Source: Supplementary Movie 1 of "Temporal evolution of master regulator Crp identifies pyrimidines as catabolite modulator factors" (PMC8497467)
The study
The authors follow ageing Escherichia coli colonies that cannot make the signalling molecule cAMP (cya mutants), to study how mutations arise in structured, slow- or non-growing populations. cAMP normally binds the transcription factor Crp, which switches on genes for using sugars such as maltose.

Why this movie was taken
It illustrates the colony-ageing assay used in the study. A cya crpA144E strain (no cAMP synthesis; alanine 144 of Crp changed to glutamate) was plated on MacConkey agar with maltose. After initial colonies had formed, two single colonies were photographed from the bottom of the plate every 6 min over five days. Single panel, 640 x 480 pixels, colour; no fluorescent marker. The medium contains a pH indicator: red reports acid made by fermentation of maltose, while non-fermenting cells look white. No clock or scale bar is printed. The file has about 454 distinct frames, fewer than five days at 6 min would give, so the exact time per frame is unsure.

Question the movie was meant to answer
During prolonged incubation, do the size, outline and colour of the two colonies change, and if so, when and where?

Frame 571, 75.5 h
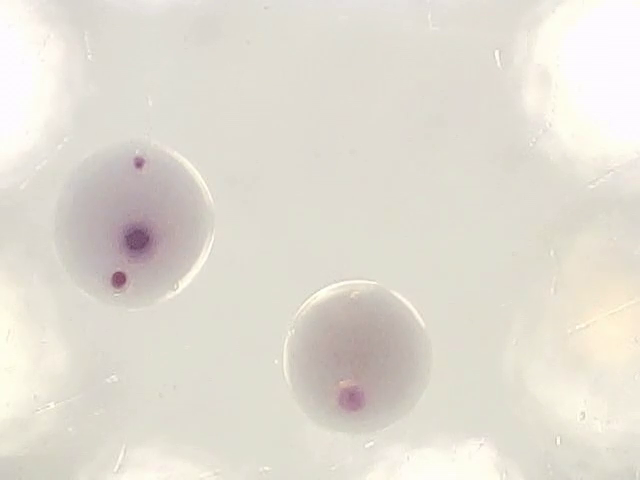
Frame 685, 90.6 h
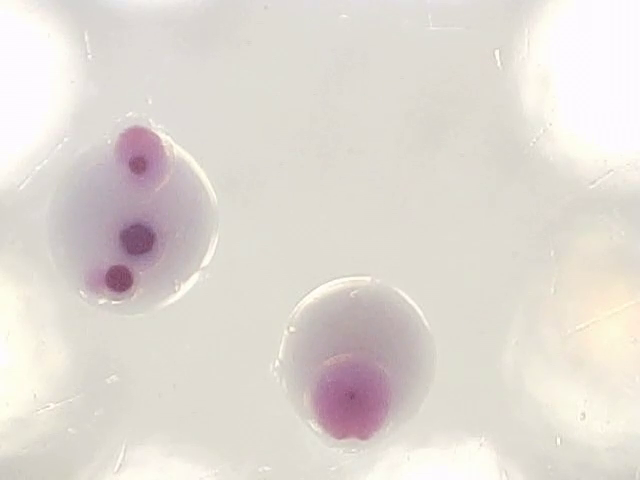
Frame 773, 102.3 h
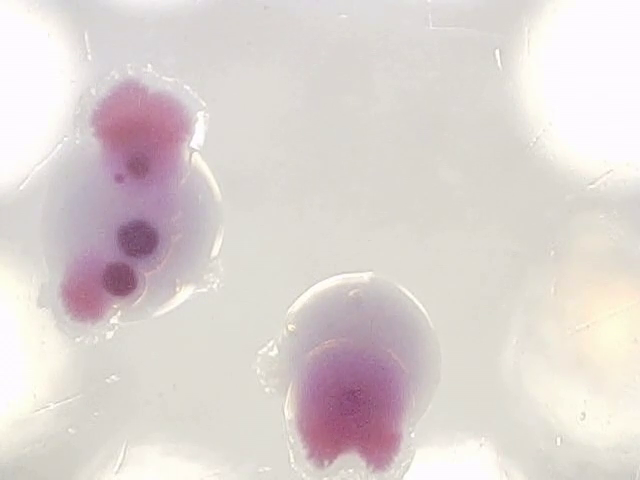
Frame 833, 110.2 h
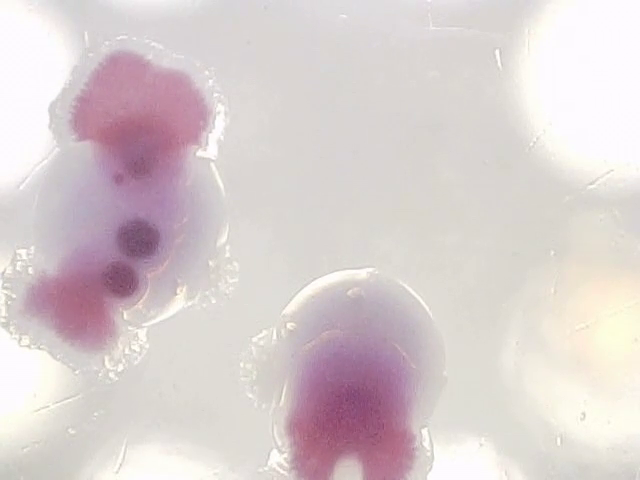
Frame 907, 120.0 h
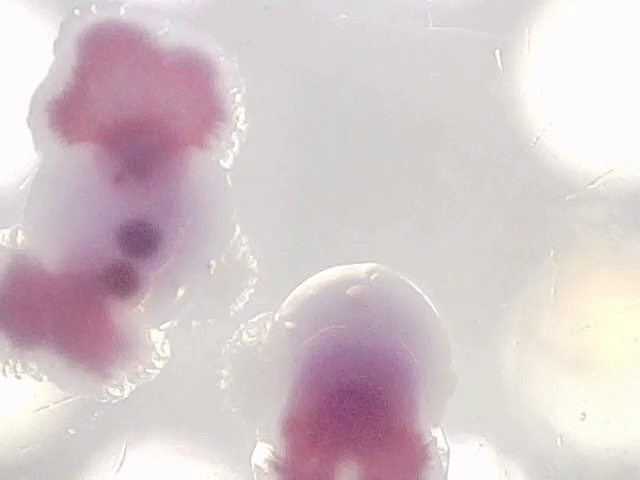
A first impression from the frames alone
Two fermenting clones switch from a compact dark core to a fast pale lobe, and the central clone never does. Seen: the upper-rim focus appears at about 67 h as a small dark dot, sends out a pale lobe from about 80 h, and its core then hardly widens. The lower-rim focus appears at about 60 h, grows as a sharp disc for about 25 h, then gains a pale rimward fringe that becomes a lobe. The central focus is visible for more than 90 h without any lobe. Inference: the clone may start deep in the colony, break through to the free surface or rim, and then spread as a thin, oxygen-rich sheet. Alternatively, a second mutation in the core may found a faster lineage, so one papilla would show two successive selective sweeps. The different delays and the off-centre start of the lobes make the second idea worth testing, but position alone could explain both.

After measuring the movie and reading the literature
Mutant clones creep, then spread much faster
On two ageing bacterial colonies, three of five visible mutant clones began as a small dark spot and, a few hours to about a day later, also put out a pale area that spread several times faster, while the oldest clone, nearest a colony centre, did not.

The cause cannot be settled from this movie: depth, genotype and re-streak tests are missing. What can be seen is a growth pattern in 3 of 5 red clones on two colonies. The movie has no duplicated frames and at most 0.3 px of drift; its hours are nominal.

Each main clone first appears as a dark dot: central at 25 h, lower at 60 h, upper and right-colony at 66 h. The discs widen slowly, mostly 0.3-0.5 px/h. At three of them a pale zone then appears and reaches 2-3 px/h or more. The wait is 4-6 h for the right-colony clone, which the first reader did not list, 13.5 h for the upper and 17-24 h for the lower. The central clone shows no lobe for about 95 h. A fifth, late, small focus shows none either, but is soon overrun.

Two parts of the original description change. The upper core keeps widening, and the lower core grows at the same 0.48 px/h before and after its lobe begins. So, at the lower focus at least, a fast phase is added to a slow one. Nor is the lower lobe strictly rimward: it starts 55-90 degrees off the nearest-rim direction.

My best guess, at even odds, is position: clones confined in a dense, spent colony creep, and their parts that reach free surface or margin spread. The right-colony clone has surface relief from its first frames and the shortest wait. Upper and lower relief also come before the lobes, though sharpening confuses that measure. Published work describes interior starvation beneath continued edge expansion.

Several measurements go against it. Distance from the rim does not order the waits. The lower clone raised the surface 5-12 h before spreading, from one side only. Lobe edges are broadest outside the colony, so blur does not prove burial. The right front slows instead of holding one speed. A bright signal beside the central clone was assigned to its neighbour without proof.

A second mutation is the main rival, at about 22%, because this group reports second crp hits and cmk mutations in A144E backgrounds. It would need three extra hits within about 14 h and none in the oldest core.

The paper cites the movie only for papillae appearing; Figs 1, 3 and 6 show no time course. The nearest opened paper says papillae invade the plate. Only the two-phase timing is left as new. Next step: genotype and re-streak core and lobe of one papilla, and section papillae before and after lobe onset.

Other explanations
1. Second mutation in the core founds a faster lineage, about 22%. FOR: one-sided lower start; variable lags; core unaffected; the paper reports second-site crp mutations and cmk mutations co-occurring with A144E. AGAINST: needs 3 independent extra hits in about 14 h, one about 5 h after a focus appeared, and 0 in the oldest core; the right pale zone surrounds its dot almost from birth. Decisive test (genotypes) cannot be run.
2. Different first mutations giving compact or spreading clones, about 5% alone. AGAINST: both phases occur in one papilla in 3 foci.
3. Acid or dye diffusion instead of cells, about 5%. FOR: violet tint spreads through both hosts; the right front slows with time. AGAINST: jagged edge and raised clear outgrowth beyond the colonies; upper and lower fronts do not slow.
4. A separate new mutant born next to the lower core, about 5%. FOR: off-centre start; a fifth focus does appear near the upper one. AGAINST: coincidence at 3 foci.
5. Something else, or a mix of these across foci, about 13%.
6. Frame or drift artefact: excluded. Codec sharpening affects halos around cores, not the lobes.

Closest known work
Nearest: PMC5431349 (opened, passages). Same cya ageing assay on maltose MacConkey; red papillae appear from about day 4 and progressively invade the plate surface. Left as new: the slow-disc-plus-fast-pale-zone time course and lags in 3 of 5 foci; no such kinetics in the passages read.
PMC6603298 (opened, passages): sequencing of ageing populations starting from A144T and A144E; supports second hits; no papilla morphology in the passages read.
PMC12106844 (opened, passages): interior growth limited by nutrient and oxygen gradients while the edge expands linearly; gives a mechanism, no mutant clones in the passages read.
PMC6722413 (opened, passages): mutant microcolonies on ageing B. subtilis colonies; no two-phase spread in the passages read.
PMC13162491 (opened, passages): growing islands and diversification in ageing E. coli colonies; no two-phase papilla in the passages read.
PMC4183559 and PMC10089160: search hits only, not opened.

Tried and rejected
Rim distance as trigger: came out against. Lobe starting because the core stops: came out against for the lower focus. Edge blur as depth gauge: not clean. Highlight maximum as a relief gauge: confounded by sharpening at upper and lower cores and by a neighbouring bright signal at the centre; directional only for the right focus. Central trip at frame 697: read as colour spill. Lower core-edge values at frames 821-881 (30 px) and right 'core' values before frame 641 followed other edges and were discarded. Lobe-segmentation output was truncated for lower and right foci and not used.

